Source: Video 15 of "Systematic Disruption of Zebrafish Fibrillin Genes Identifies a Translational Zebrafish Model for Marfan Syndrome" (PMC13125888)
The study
The authors disrupt the three zebrafish fibrillin genes with CRISPR/Cas9 and examine the development and function of the cardiovascular system. Fibrillins are extracellular matrix proteins; human fibrillin defects cause Marfan syndrome.

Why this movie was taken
It belongs to a set comparing neutrophils in the tails of control embryos and of embryos injected with Cas9 and fbn3 guide RNA, at 2 and 3 days postfertilization. This one is most likely the wild-type control at 3 days. The embryo carries Tg(mpx:GFP), which labels neutrophils green; nothing else is labelled. Single panel, tail tip to the right. A z-stack was acquired every 30 s for 2 h. No clock or scale bar is visible in the frames seen.

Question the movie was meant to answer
Where are neutrophils located in the tail, and how do they move over time?

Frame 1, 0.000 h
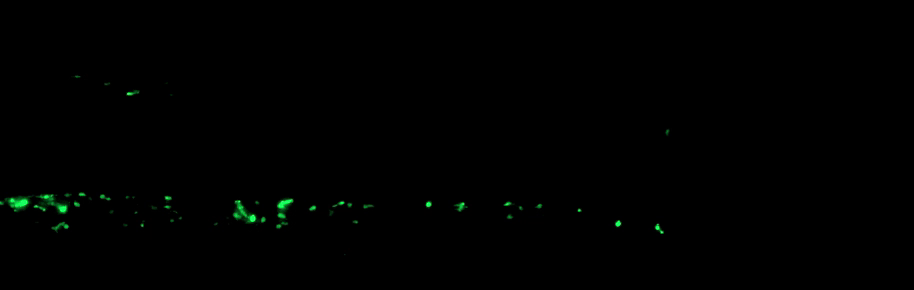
The neutrophils of this embryo are concentrated in a narrow ventral band along the tail, most probably the caudal hematopoietic tissue (CHT), which lies around the caudal vein plexus. From other work, erythromyeloid progenitors start making blood here and stem cells from the dorsal aorta seed it afterwards (PMC10427629), so young neutrophils arise and are held here, while mature ones crawl out through tissue or enter the blood to patrol. The mpx promoter drives GFP in these granulocytes, leaving vessels, muscle and matrix dark, so the CHT is inferred from cell position.

Neutrophils are densest toward the trunk, including two tight clusters in the close-up, and thin out to single cells toward the tail tip. That fits a reservoir with few dispersed cells: about 97% of the signal lies in the band, only a few cells lie dorsally or near the fin edge, and nothing suggests recruitment to a wound. Rounded cells beside elongated ones suggest resting and crawling states, though touching neighbours could merge into long shapes, and one frame cannot show movement.

Fibrillins build extracellular microfibrils and regulate TGF-β availability (PMC3012016), so losing fbn3 could plausibly alter neutrophil retention or migration. This embryo, probably an uninjected 3-day control, should supply the baseline: which neutrophils stay in the niche, and which roam over two hours.

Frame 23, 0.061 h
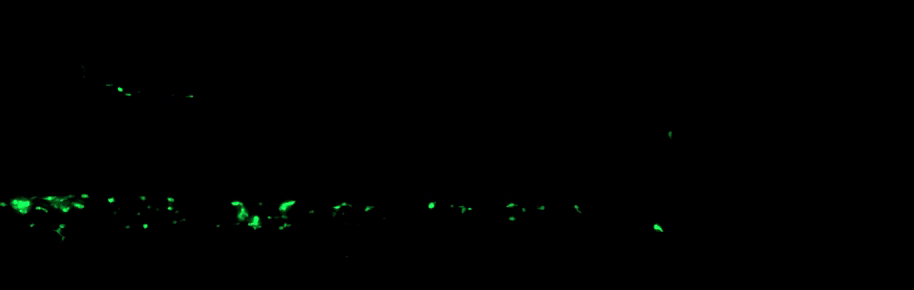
The niche holds most of its neutrophils in place while a minority remodel their shape or crawl, so over under four minutes this is a mostly retained pool with active individuals. The large clusters keep their positions. All parts of the band share the same small tailward and ventral shift, so that is probably embryo drift, not migration.

Below the trunk-side cluster, one branched neutrophil withdraws the arm that reached its round neighbour, then extends a thin process ventrally with a swollen tip. Cycles like this probably reflect actin-driven protrusion and myosin-driven retraction as the cell probes the matrix. In the cluster's tailward partner, a compact bright cell flattens and now abuts its neighbour.

Near the tail tip, a bright round neutrophil shrinks and breaks into faint specks trunkward of its place within about a minute, and the last speck fades by 0.058 h, while the two-lobed cell beyond it pulls together. This stepwise loss suits a cell thinning or moving deeper better than one swept off by blood. Dorsally, the brightest neutrophil steps trunkward: a small front body appears ahead of it at 0.042 h and brightens as the original dims. Farther tailward another dorsal cell brightens from faint specks over about two minutes, which suits crawling or rising into imaged depth better than arrival in a vessel.

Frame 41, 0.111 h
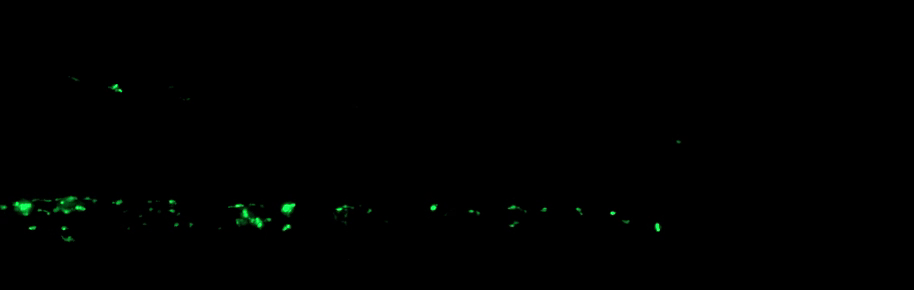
A few neutrophils complete crawling steps while the large trunk-side cluster stays put, so retention in the niche coexists with local patrol. The branched neutrophil below that cluster now follows its ventral process: its body shifts toward the swollen tip, the arm near the round neighbour withdraws, and it ends compact and farther ventral. The earlier extension was thus a leading process as well as a possible probe. Forward actin protrusion with myosin-driven rear contraction probably powers this step. Nearby, a small neutrophil stretches into two lobes, then compacts again with little net travel. In the mid-niche group, the dorsal cell sends a thin process trunkward from about 0.10 h, so this group is less quiet than its outline suggests.

Along the niche's dorsal edge, a neutrophil gains a separate tailward bulb as its original body dims, suggesting its contents are moving forward, though a second cell arriving is possible.

Near the tail tip, two neutrophils appear faintly at about 0.083 h and brighten in place over about 90 seconds, one of them where the vanished round cell left its last specks. That suits a return to imaged depth or regathering better than sudden delivery by blood. The lone cell near the fin advances by about one cell width within a single 30 s step, in a burst.

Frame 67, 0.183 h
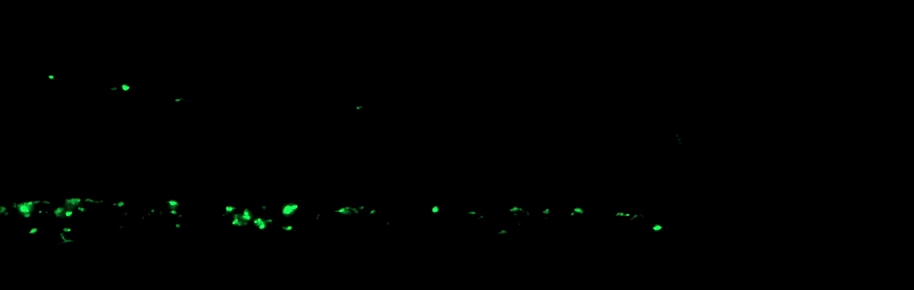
Individual neutrophils keep remodelling and crawling, and the mid-niche group now lets one go, so the niche holds its pool without freezing it. There, the cell with the trunkward process draws its body after it, parts from the group by about 0.14 h and rounds up just trunkward, while the remaining cells loosen. The large trunk-side cluster holds its place, while its tailward partner loosens: a bright cell on its tailward side dims and merges into the group, and a compact bright cell emerges ventrally, probably by rearrangement within the group, although depth changes could contribute.

The branched neutrophil below does not continue its ventral step. It draws out obliquely, then in the last minute or so sends a long thin arm dorsally, back toward its round neighbour. This favours local probing with changing polarity over directed migration.

Dorsally, the brightest neutrophil stretches tailward, then rounds up at its front, leaving a faint trailing remnant, as expected when the rear contracts after the front advances. Other dorsal cells brighten or appear as the fin-edge cell fades; movement in depth could explain this, so it need not be recruitment.

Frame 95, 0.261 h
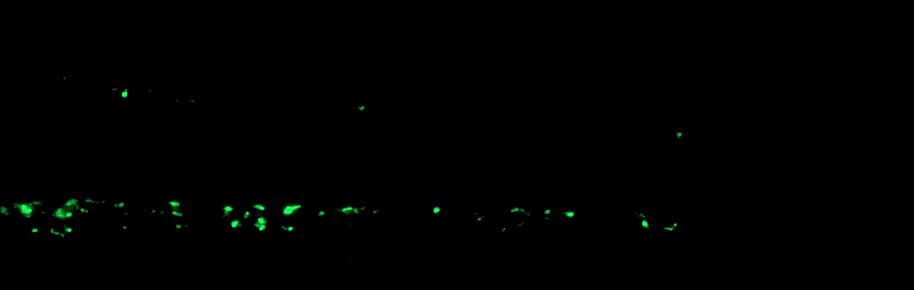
The mid-niche group of neutrophils now breaks up into separate cells, while the large trunk-side cluster holds. A small bright body appears dorsal to the group from 0.20 h as its central cell shrinks to a thin two-lobed shape. Within about two minutes the new body lengthens tailward, then shortens again. Most likely a neutrophil squeezed out of the group, although depth movement could contribute. The ventral neighbour pulls in its spread portion and rounds up. The group is therefore a loose gathering of motile cells, completing the loosening that began when its trunkward cell left.

Near the tail tip, two neutrophils move tailward in file. The leader stretches into a thin, hooked form, while the follower shifts its contents into a bright front and leaves a faint rear, ending near the leader's former place. They may share a tissue path. Another niche neutrophil nearby contracts trunkward, and the brightest dorsal cell shifts ventrally through a two-lobed stage, so no common attractant is evident. The fin-edge cell is drawn out into faint specks, then regathers and brightens about one cell width farther dorsal by 0.208 h, close to the level it held before its burst. Its fading was thus at least partly a thinning during a reversal, not departure.

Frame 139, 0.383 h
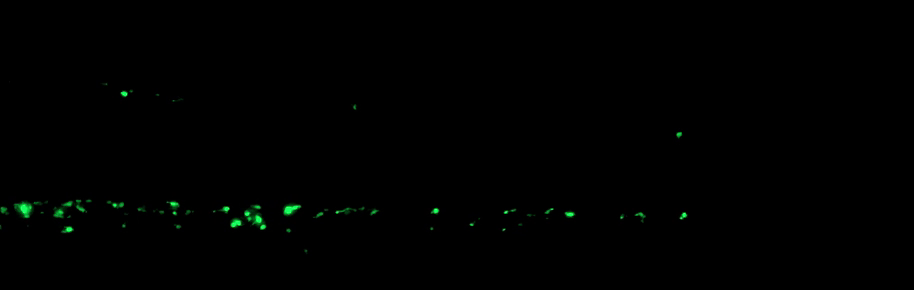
The niche's loose clusters keep exchanging contacts, so neutrophil retention here looks dynamic. In the mid-niche group, the ventral round neutrophil dims and draws out into lobes, then gathers into a broad, bright form within about five minutes. Beside it, a compact cell becomes distinct at the ventral edge of the central cluster while faint extensions spread dorsally, narrowing the gap to a small neutrophil that has become two-lobed. The large neighbour barely changes, so activity differs even among adjacent cells.

Near the trunk, the branched neutrophil compacts, arches toward its round neighbour and finally merges with it in the image. Contact is likely, fusion is not; overlap in depth is possible.

At the tail tip, the leader rounds up and fades, then a bright cell appears slightly dorsal and tailward, perhaps the same one returning to depth. The follower stays put, then disappears from its place in the last minute or so, possibly moving dorsally, which weakens the shared-path idea. A faint neutrophil also appears farther ventral, perhaps leaving the niche.

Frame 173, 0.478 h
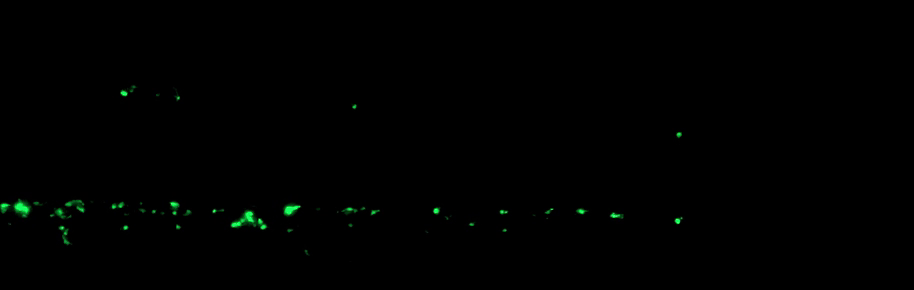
The neutrophils crawl in different directions along the niche, so this still looks like local patrol. Near the tail tip, one neutrophil stretches and moves trunkward while the next one trunkward moves tailward, narrowing the gap between them; the tip-most cell passes through a beaded form and regathers slightly ventrally. A shared attractant remains unlikely.

Near the trunk, the compact form left by the merged pair sends a thin process ventrally, and between 0.414 and 0.431 h its bright body gives way to a long, dim strand. The strand then holds its length for about three minutes before a small bright body appears at its dorsal end. Probably one cell is spreading and beading through tight tissue, though the two neighbours may be separating again.

Dorsally, a faint neutrophil advances tailward past the stationary brightest cell over the whole interval, a pace that suits crawling and not bloodstream transport. In the niche, separate neutrophils join into an arch, and the mid-niche group becomes a continuous chain, extending the contact exchange.

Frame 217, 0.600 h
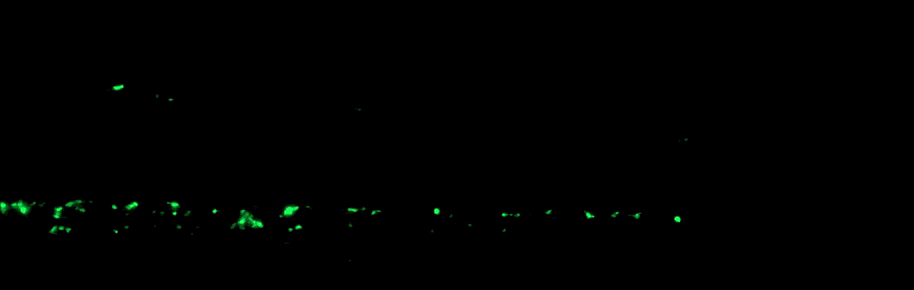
The neutrophils keep reversing and reshaping near their places, supporting local patrol over directed recruitment. Near the trunk, the long ventral strand persists until 0.539 h, then within about a minute gathers dorsally into a compact body beside its round neighbour. It next spreads sideways, and by 0.600 h lobes flank that neighbour. The round neighbour stays distinct throughout, so two cells now look likelier than one beading cell. Rapid myosin-driven shortening probably pulled the extended cell back before new protrusions formed.

In the niche above, one of two adjacent neutrophils moves tailward, rounds up and elongates again, while its partner barely moves. The trunk-most cluster now loosens into several bodies and the mid-niche group becomes a dimmer, lobed mesh, so even dense clusters are not fixed.

Near the tail tip, a neutrophil stretches into two separated bodies, either one beaded cell or two cells parting. The brightest dorsal neutrophil turns trunkward and dorsally, opposite to its earlier tailward step. The lone mid-dorsal and fin-edge cells fade, through thinning or leaving the imaged depth.

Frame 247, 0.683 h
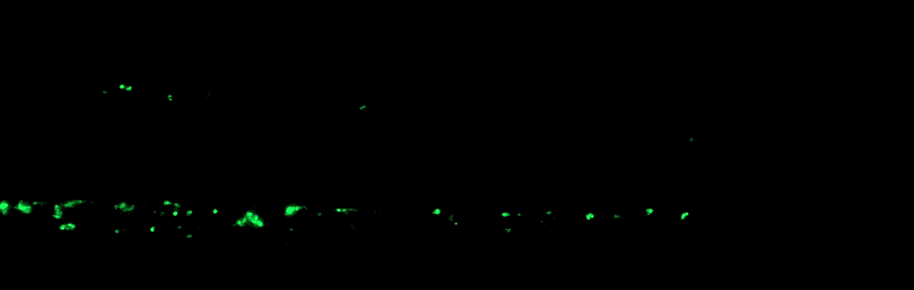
The neutrophils now mostly contract and regather in place, a consolidating phase of the same local patrol. Near the trunk, the round neutrophil and its flanking lobes close into one compact mass between 0.614 and 0.628 h, which then pushes a lobe tailward. Either close contact or one cell pulling in its arms fits, so my two-cell reading is again uncertain. In the niche above, a small round neutrophil vanishes just as its larger partner rounds up and sends a short extension toward its place. The partner then spreads trunkward and dims. Probably they touched, though the small cell may have left the imaged depth. The mid-niche mesh tightens into a brighter arch, so the looseness seen earlier was reversible.

Near the tail tip, one neutrophil stretches tailward, rounds up at its front by 0.642 h, then pauses: a step-and-stop gait, probably driven by front protrusion and rear contraction. The mid-dorsal and fin-edge neutrophils reappear, favouring a temporary loss from view over departure.

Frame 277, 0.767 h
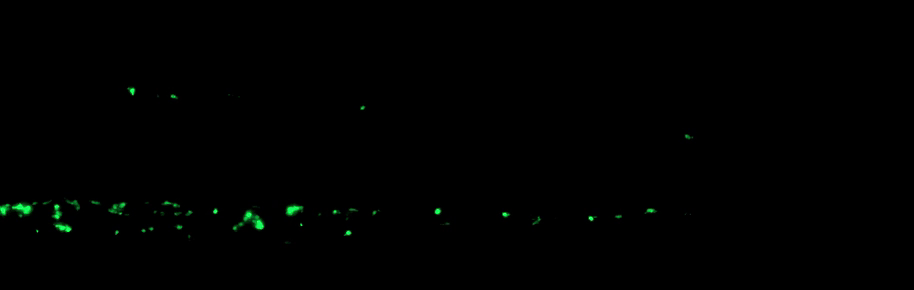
Most neutrophils hold their places while a few break contacts or start to crawl, so local patrol continues. Along the niche's dorsal edge near the trunk, one long shape separates: its tailward end pulls away from 0.711 h, gathers and advances as a slim body, while the dimmer remainder thins and bends ventrally. Two neutrophils parting is likeliest, since each part then changes shape independently. The compact mass below first absorbs its round trunkward lobe, then stretches obliquely after about 0.74 h, showing that consolidation was brief.

Farther tailward, a faint neutrophil ventral to the niche brightens over several frames and edges trunkward, which suits regathering or rising into imaged depth better than arrival by blood. Near the tail tip, two faint bodies draw into one branched form, and the tip-most neutrophil dims progressively before leaving only specks, probably by thinning or moving deeper. A faint dorsal neutrophil pauses, then crawls tailward from about 0.73 h, consistent with stop-and-go movement.

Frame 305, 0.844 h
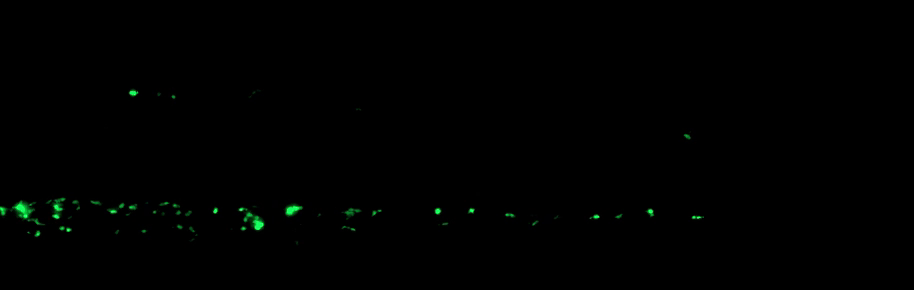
Neutrophils now break contact and crawl away from the compact mass near the trunk, so this group was a temporary gathering. A dim, spread cell bulges from its trunkward side by 0.792 h, pulls free by about 0.819 h and stretches toward the large cluster, leaving two round bodies almost still. The mass therefore probably held at least two cells, perhaps three, which weakens the single-cell reading. Its thin, drawn-out form suits squeezing through confined tissue, with front protrusion outrunning rear contraction.

On the niche's dorsal edge, the arched shape also parts: its trunkward end advances over the neighbouring column while a hooked remainder stays. The large cluster rounds up and sends short processes tailward. The mid-niche group, still one mass at 0.80 h, starts to open too, with small bodies drawing away on its trunkward side by the end.

Near the tail tip, the tip-most neutrophil regathers from specks into a bright two-lobed cell by 0.819 h, favouring thinning or a depth change over departure. Another brightens within the niche line, while the mid-dorsal cell fades again. The faint dorsal neutrophil keeps crawling tailward, at a little under one cell width per minute, so directions remain mixed, as in local patrol.

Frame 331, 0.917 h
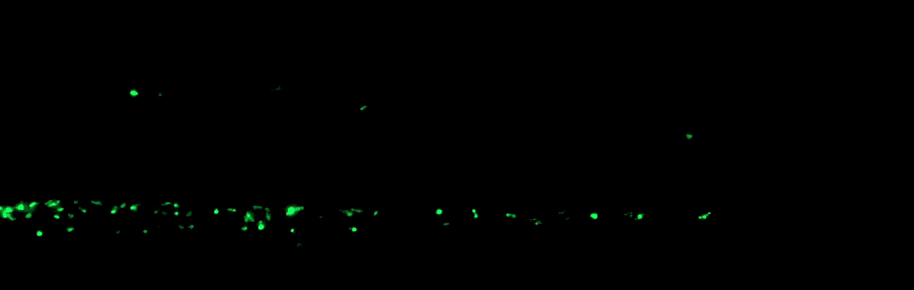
Neutrophil gatherings now come apart at two places, so even the large clusters are changing groups of motile cells and not the fixed anchors of my early notes. The large trunk-side cluster first gains a cell: the thin neutrophil that left the compact mass draws into it by 0.869 h, probably by rear contraction. From 0.881 h the cluster spreads trunkward to meet the trunk-most cells. By 0.917 h much of the signal has gathered there, leaving separate bodies behind, as if several neutrophils crawled trunkward, although depth overlap hides individual identities. Of the two round bodies left earlier, one fades by 0.892 h.

The mid-niche group opens over the same minutes. A round bright neutrophil stands apart ventrally, an arc of cells forms on its tailward side, a thin cell lies trunkward, and only a loose mesh remains between them. Its cells are probably crawling apart, since several separate bodies appear as the mass shrinks.

Near the tail tip, a round neutrophil breaks into lobes, moves trunkward and regathers, while the tip-most cell edges tailward. The faint dorsal neutrophil keeps crawling tailward. These opposed directions still favour local patrol. The mid-dorsal cell brightens again near its former place, probably regathering or returning to imaged depth.

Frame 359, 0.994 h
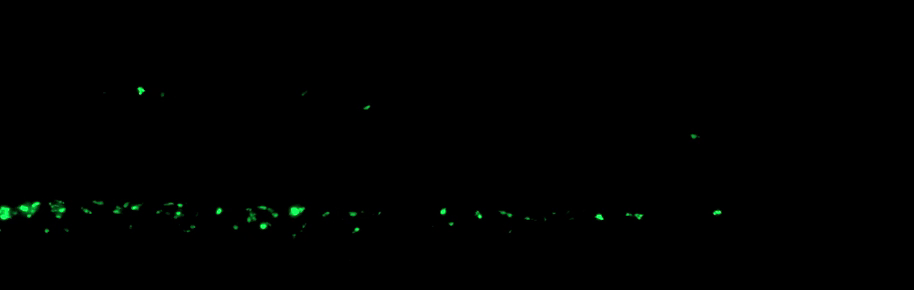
The trunk-most neutrophils now pack into one compact mass while the mid-niche group finishes dispersing, so gathering and scattering go on side by side in the same niche. At the trunk end the separate bodies close up by 0.931 h and a thin ventral process is drawn in by 0.956 h, after which the mass hardly changes. The next pair tailward becomes linked by a brightening bridge, while the dorsal cell of the third group thins into an arch and then a faint mesh. In the mid-niche group no body much larger than a single neutrophil is left by 1.0 h, compared with a mass several times that size at 0.80 h.

Ventral to the trunk groups, a round neutrophil takes a clear step: it sends out a tailward bulb, becomes two-lobed by 0.956 h, and in the next frame is a single body at its front, probably after rear contraction. It then dims. Its neighbour drops to two faint specks within the same 45 seconds, through thinning or moving deeper.

The tip-most neutrophil likewise pulls its rear into its front, and the faint dorsal crawler keeps heading tailward. Both outrun a shared tailward shift that is larger near the tip, suggesting slight straightening or growth of the tail.

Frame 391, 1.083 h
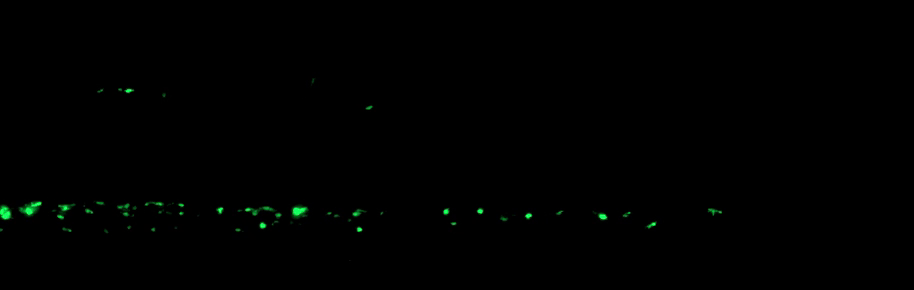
The niche neutrophils keep probing and regathering, while one near the tail tip crawls out of the niche line. That cell stretches tailward by 1.025 h, bends ventrally, collects into a bright front by 1.069 h, then elongates again, as expected when rear contraction follows front protrusion. A faint body remains behind, probably a second neutrophil that lay beside it.

The trunk-most mass extends a ventral, tailward lobe from 1.008 h and draws it in by 1.083 h, so its packing was not the settled state I described. The third group's mesh flattens along the niche axis, sends thin processes both ways, then gathers centrally, possibly guided by tissue or vessel structure. The former mid-niche group stays dispersed, its cells strung out along the niche.

Dorsally, the brightest neutrophil turns from a slight tailward advance at about 1.0 h and moves trunkward in two-lobed steps toward a faint neighbour that brightens, while the faint crawler veers dorsally and tailward as it dims. Mixed directions still suit patrol. The fin-edge cell disappears within about a minute; its earlier returns favour loss from imaged depth.

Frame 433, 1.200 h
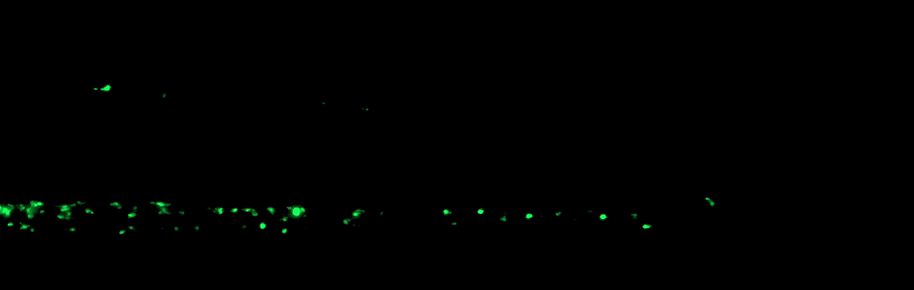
A neutrophil now leaves the trunk-side gathering and crawls ventrally, so the packed mass releases a cell as well as sending out lobes. The mass loosens by 1.122 h and reaches the neighbouring cluster; from this contact a long body stretches ventrally by 1.161 h, is separate by 1.181 h, and gathers into a branched form farther ventral by 1.200 h. Front protrusion followed by rear contraction probably drives this exit, perhaps through a narrow tissue gap. A second small body brightens below the mass, by crawling or rising into imaged depth. In the last minute or so, the neighbouring cluster's round centre gives way to a ventral lobe, while the third group's cells draw into contact, so dispersal and gathering coexist.

Near the tail tip, the neutrophil that left the niche line contracts slightly trunkward and then pauses, so its outward step did not continue. The tip-most cell rounds up, then stretches dorsally. The brightest dorsal neutrophil steps trunkward until about 1.15 h, meets its faint neighbour and stays compact until a new front appears trunkward at 1.20 h. The faint dorsal crawler drops its long tailward course: it turns ventrally and slightly trunkward until about 1.16 h, then heads tailward again. Such unlike behaviour again suits local patrol.

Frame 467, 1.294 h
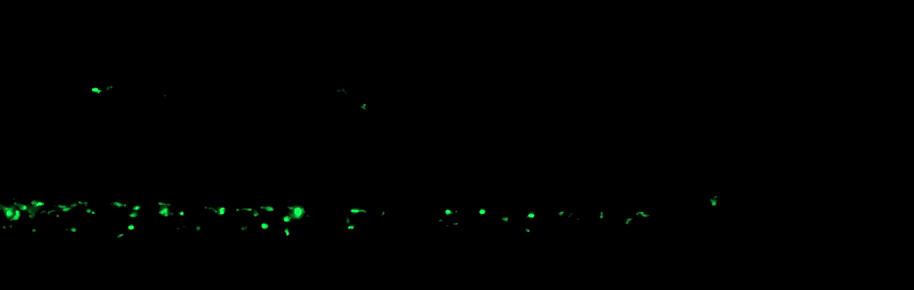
The neutrophil that left the trunk-side mass now appears to return to it, so its exit was probably an excursion of a few minutes and not the release I described. It bends trunkward to meet the small ventral body at 1.217 h, and by 1.231 h most signal has gathered there with a thin tail behind. After rounding up at 1.247 h, a long body reaches dorsally by 1.264 h and curls along the mass's tailward side as a crescent, leaving only faint specks. Contact with the small cell, then reversal of front and rear, would explain this, though which of the two cells returned is uncertain. In the third group, the ventral portion vanishes at 1.294 h as a thin strand appears trunkward, probably one neutrophil stretching away.

Near the tail tip, the neutrophil that had crawled out of the niche line also returns: it stretches tailward at 1.217 h, puts up a dorsal process at 1.25 h, and by 1.267 h lies drawn out back at the level of the line, above the neighbour it had left. Trunkward of this pair, a bright round neutrophil that had hardly moved shrinks sharply between 1.267 and 1.294 h, thinning or moving deeper. The brightest dorsal neutrophil resumes its trunkward step, shifting its signal into a new front by 1.231 h. Opposed directions and returns still suit local patrol.

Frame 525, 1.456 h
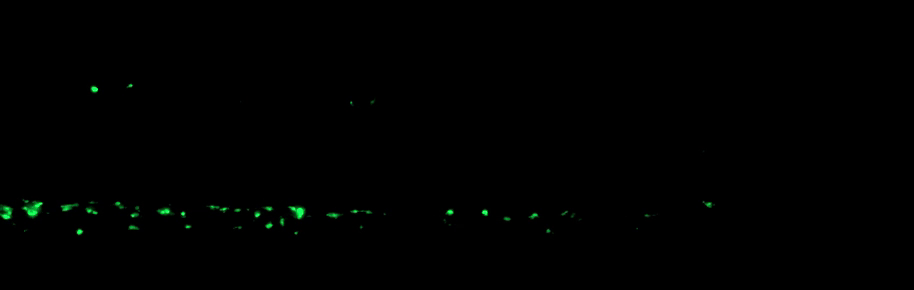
The trunk-side gathering now takes neutrophils back in. The crescent on its tailward side flattens and merges by about 1.375 h. The ventral specks regather into a bright body by 1.308 h, so one of the two cells had probably stayed behind, thinned or out of depth, while the other returned. From about 1.35 h this body has a thin link to the mass, and from 1.408 h it dims to a faint remnant, probably drawn in by rear contraction, though loss in depth is possible. The neighbouring cluster fills its dim centre and condenses, by convergence or rising in depth.

Ventrally, a neutrophil steps tailward by 1.347 h, then rounds up and stays put. Below the niche line farther along, another inches tailward to the end, while a third edges trunkward, fades and probably regathers dorsally in the line at 1.456 h. Near the tail tip, the neutrophil that returned to the line and its neighbour converge, brighten, then thin to specks, while the tip-most cell waits until about 1.43 h and then edges trunkward. The round neutrophil that had shrunk trunkward of them is gone by 1.367 h.

Dorsally, the brightest cell rounds up. Its faint companion fades by 1.42 h as a brighter body appears farther tailward, either the same cell after a quick step or another. Opposed directions still fit patrol.

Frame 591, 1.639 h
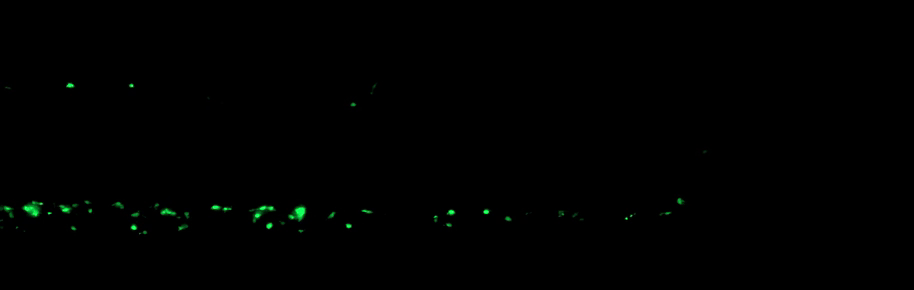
The trunk-most neutrophil mass opens again, so the intake described last time did not last. From 1.517 h it spreads lobes toward the neighbouring cluster, regathers into a bright ventral body by 1.608 h, and loses that body within two minutes. The neighbouring cluster brightens on its facing side at the same time, so a cell may have crossed over, though it could also have moved deeper or out of view. In the mid-niche, several cells dispersed earlier come together again from about 1.60 h beside the large body, in a smaller gathering than the first.

Dorsally, the brightest neutrophil takes a clear trunkward step: it stretches, places a small front body ahead by 1.547 h and has shifted its signal there by 1.578 h, probably through rear contraction. It then pauses, while its companion stays put throughout.

The tip-most neutrophil reverses its earlier tailward steps and crawls steadily trunkward through two-lobed shapes. Just trunkward, a ventral neutrophil rounds up brightly by 1.517 h, then dwindles to specks farther trunkward, probably by thinning or moving deeper. A neutrophil in the niche line trunkward of it also dims between 1.53 and 1.60 h. Farther along, another ventral cell steps trunkward. Several trunkward moves now coincide, but stationary neighbours argue against a general recruitment.

